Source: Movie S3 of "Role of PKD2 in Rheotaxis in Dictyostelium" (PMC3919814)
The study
The authors made Dictyostelium discoideum amoebae lacking individual putative calcium channels or other candidate mechanosensing proteins, and compared how wild-type and mutant cells migrate on glass with and without a flow of liquid over them.

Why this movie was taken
It is the no-flow control for pkd2 knockout cells, which lack PKD2, a putative calcium channel of the TRP family; a companion movie shows this mutant under flow. Cells were left to attach to a glass coverslip for 30 min in MES buffer with 1 mM calcium and mounted in a flow chamber. Here no liquid is flowing. Single panel, phase contrast, 10x objective, no fluorescent marker. The red lines are not explained in the caption; they are probably tracks from the tracking software. One frame every 15 s, stated to cover 10 min, although this file has only about 30 frames (about 7 min at that interval). Field 160 × 95 µm, about 0.65 µm per pixel; no scale bar or clock.

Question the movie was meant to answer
How do pkd2 knockout cells move when there is no flow, how far do they go, and do their paths share any direction?

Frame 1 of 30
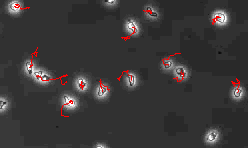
These are single pkd2-null Dictyostelium amoebae crawling on glass. In this organism, actin polymerisation pushes out pseudopods, adhesion to the glass gives traction, and myosin II contracts and retracts the rear. With no external cue, Dictyostelium generally makes a persistent random walk, as new pseudopods form and compete around the cortex. PKD2 is a putative TRP-family calcium channel that might let calcium in when the membrane is stressed. Without flow there is little such stress, so this control asks whether the mutant's basic motility machinery works, and whether its paths share any bias before shear is applied.

The cells are attached and already differ in shape. Some are elongated or irregular, suggesting polarised or protruding cells, while others are compact and ringed by a bright phase halo, probably rounder and thicker. Two pairs lie in contact, probably by chance, since aggregation normally needs hours of starvation.

Tracks extend well beyond many cells in this first frame, so they probably show whole paths drawn in advance. If so, they predict modest travel, from a few micrometres to about 20 µm, with turns, doubling back and no obvious common direction. One frame cannot show movement itself, so the coming frames must confirm this.

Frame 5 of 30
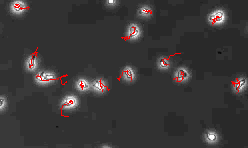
The pkd2-null cells are crawling, so they can still turn protrusion and grip into movement without PKD2. Over about 1 min most bodies shift by roughly 1–5 µm, broadly within the range reported for vegetative Dictyostelium. The cells advance along lines that stay fixed, which supports the idea that the tracks were drawn in advance.

Movement comes with repeated changes of shape. The cell below the left-hand pair rounds up over its starting place, then lengthens toward the later part of its track. Probably actin is pushing out a new pseudopod there after the earlier protrusions were withdrawn, though neither actin nor myosin II is visible.

Both touching pairs have moved apart, which fits chance contact and weak cell–cell adhesion. Elsewhere one cell approaches an almost stationary neighbour until their halos meet. Several cells move the same way, but others move across or against them, so one minute gives no convincing shared direction.

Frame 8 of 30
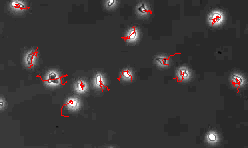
The pkd2-null cells go through repeated cycles of extension and retraction, and only some cycles produce travel. The long cell at left pulls in its trailing end within about 15 s, stretches forward again over the next 15 s, then compacts, so two quick cycles carry its body roughly 5 µm along its track in 45 s. This fits pseudopods that gripped the glass while the rear contracted, probably through myosin II.

The cell below it shows an unproductive cycle. The extension I described earlier did not lead into travel: a protrusion remains on its lower side for about 30 s, then is withdrawn, and the cell rounds up slightly farther from its later path. The long cell's former partner, just above it, likewise makes short-lived side projections while moving about 3 µm upward, as expected if pseudopods compete.

The two cells whose halos met separate as one moves away and its neighbour shifts less, so contact was brief. Displacements point in several directions, still without a shared bias.

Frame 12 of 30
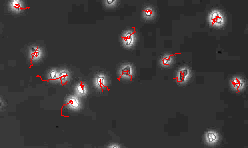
The pkd2-null cells keep changing polarity, so extension often turns into reorientation or a small step rather than sustained travel. The cell near the top compacts, stretches along one axis, then lengthens almost at right angles to it 15 s later and rounds up, ending about 4 µm away. Pseudopods probably compete without any one staying dominant. Near the left-hand group, one cell stretches toward its lower neighbour until their halos meet, then compacts within 15 s, shifted only about 2 µm; the neighbour barely moves.

The large cell beside them lengthens and, by the end, shows two bright lobes of similar size. This could be cytokinesis, with actin-driven traction pulling two daughters apart while myosin II narrows the furrow. But a stretched single cell or two overlapping cells would look similar here, so later separation is the test.

Other cells shift 2–5 µm upward, downward or sideways, still without a shared direction.

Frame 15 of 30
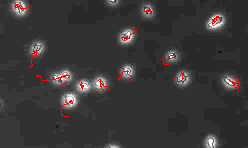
The pkd2-null cells can switch quickly from idling to polarised movement. The cell near the right edge stays round for about 15 s, then lengthens and carries its body roughly 5 µm inward over the next 30 s. Probably one pseudopod won and kept its grip while the rear retracted, since the trailing edge also moves inward. The body now lies partly beyond its drawn line, so the lines may not capture every excursion.

Other cells make smaller steps: the left-hand cell stretches obliquely upward, then shortens, ending about 4 µm up, while the small cell right of centre follows its line for a similar distance.

In the left-hand group, the touching cells separate as the lower one slides left and the upper one moves slightly up and right, again suggesting weak adhesion. The upper one is not left alone: its halo meets that of its right-hand neighbour, the cell it touched briefly in the first minute, so contacts form and break as cells jostle. The two bright lobes beside them move slightly apart, then closer, staying joined. Division is therefore not confirmed, and two cells in contact remain plausible.

Directions still differ between cells, with no shared bias.

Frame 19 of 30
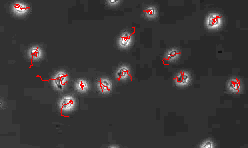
The pkd2-null cells readily undo their own excursions, so much of their effort cancels out. The cell near the right edge, which had stepped inward, rounds up within 15 s about 2 µm back toward the edge and drifts to about 3 µm back by the end, returning to its drawn line. Its step was thus real but mostly reversed; probably the new front lost its grip and was retracted. The left-hand cell likewise shortens and retraces about 3 µm of its upward move.

The two-lobed body shortens into one compact cell over about 1 min, while a phase-dark projection shifts from its left to its lower side. This argues against division and favours a single stretched cell that re-polarised, although one cell overlying another is not fully excluded.

The lower cell of that group finally moves about 2 µm onto its later path, and the renewed contact between its two neighbours breaks within 15 s as one moves right. Several cells drift downward, but others go left or right, still without a convincing shared bias.

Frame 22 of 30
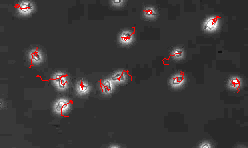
The pkd2-null cells still turn pseudopod cycles into short steps, and two such steps close a gap between neighbours. The cell right of the left-hand group stretches obliquely downward over about 30 s, then swings its long axis and brings its body roughly 4 µm toward the next cell, which itself moves about 2.5 µm toward it. Their centres close from about 15 to 9 µm and their halos merge, though true membrane contact cannot be resolved. Approach from both sides could be attraction, but a chance encounter is more likely, since earlier meetings were brief.

The small cell right of centre draws in its trailing side within about 30 s and rounds up about 3 µm farther along, probably by rear contraction. The formerly two-lobed body stays compact while its phase-dark region moves around with almost no net travel, further favouring a single cell that keeps re-polarising.

The lowest cell of the left-hand group moves about 4 µm left and the cell in the upper-left corner about 3 µm right, so there is still no shared bias.

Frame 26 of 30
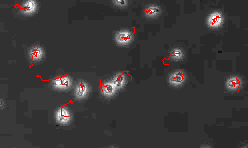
The pkd2-null cells can still complete a coordinated step, and the lowest cell of the left-hand group now makes one of the clearer ones. It shifts slightly downward, lengthens along that direction over about 30 s, then draws in its trailing end within 15 s, leaving its body about 6 µm from where it began. Having just moved left, it has turned rather than persisted. Probably the new front gripped the glass before myosin II pulled in the rear.

Its upper neighbour shows the opposite outcome: a thin phase-dark projection reaches toward the lower cell, is gone 15 s later, and the cell lengthens sideways with little net travel.

The two cells whose halos merged stay together for the full minute, longer than the earlier brief encounters, though both reorient. Weak adhesion or simple lack of separating movement would fit.

The upper-right cell moves about 4 µm up and right, while others shift 2–3 µm left, right or upward, so direction remains unshared.

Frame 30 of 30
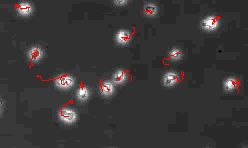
The pkd2-null cells end as they began, taking short steps that they often redirect or undo. The lowest cell of the left-hand group stretches a pointed front down and right, rounds up within 15 s, then lengthens up and right before compacting, for a net shift of only about 3 µm rightward. Probably successive pseudopods arise at different sites and neither holds long enough to set a lasting polarity. The upper-right and upper-left cells retrace about 3–4 µm of their recent moves, while the cell below the small one right of centre stretches left, then shortens about 4–5 µm along.

The joined pair begins to part: the lower cell reaches toward its neighbour, then rounds up as the other compacts and shifts about 2 µm away. Their halos still meet, so weak, reversible contact fits better than lasting adhesion.

Moves remain leftward, rightward and downward. Across about 7 min, these few cells show that motility without flow does not require PKD2, with modest travel and no evident shared direction. Whether speed is normal needs wild-type cells, and any role in sensing flow needs the companion movie.

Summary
Pkd2-null amoebae crawl by repeated cycles of extension, grip and rear retraction, presumably driven by actin and myosin II, neither of which is labelled. At the start the cells are attached, some compact and some elongated. In the first 1:45 the long left-hand-group cell pulls in its rear and carries its body forward, while the lowest cell of that group withdraws its protrusion unused. Around 2:45–3:30 cells re-polarise, one at nearly right angles. The two-lobed body at this stage looked like possible division, but it was a single compact body by 5:15, so a stretched cell is more likely. By 4:30 the right-edge cell has reversed most of its inward step and the left-hand cell is retracing its climb. From 5:15 two neighbours, which both moved to meet, keep their halos joined, and by 6:15 the lowest cell makes a clear directed step. At 7:15 cells are still extending, rounding and turning. Competing pseudopods without lasting polarity would explain this pattern.

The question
Largely answered for this field. Without flow, pkd2-null cells move in short, often reversed steps. Thirteen cells that stay in view end about 2–16 µm from their starts, median 8 µm, or roughly 1 µm/min net. Their full paths are about three times longer. Net directions differ: the long left-hand-group cell goes right, the upper-right cell left and down, the left-hand cell up, the lowest cell down. Their average is about 0.5 µm, within error of zero, so I see no shared direction; the drawn paths of wild-type cells under flow, in a companion movie, do share one. Frames 8, 15 and 22 show the turns and reversals. Thirteen cells over 7 min cannot exclude weak bias, and the frame interval is uncertain. Whether PKD2 matters for steering by flow is disputed: TrpP (PKD2) mutants made in another strain still respond efficiently to flow (PMC5312093).

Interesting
1. Cells alternate between idling and travel. The lowest cell of the left-hand group stays almost in place until 3:30, then moves about 10 µm; the left-hand cell climbs about 13 µm by then and partly retreats. This could reflect excitable actin activity or fluctuating adhesion. Confident in the pattern, not the cause. Test: hour-long tracking of wild type and mutant with an F-actin reporter.

2. Two neighbours keep touching halos from 5:15 to 7:15, while earlier new contacts lasted about a minute or less. Weak adhesion, attraction or chance are all possible. Low confidence, from one pair. Test: membrane markers, contact durations against simulated random walks, and adhesion mutants.

3. The mutants seem to roam less than wild-type cells do without flow. Their drawn paths span a median of 11 µm, against 19 µm in the paper's wild-type no-flow movie. Losing PKD2 might slow cells or make them turn back more, but a different day, cell density or time since feeding could do the same. Confident in the difference between these two movies, low confidence that PKD2 causes it. Test: repeated paired tracking of both strains, with PKD2 put back in the mutant.

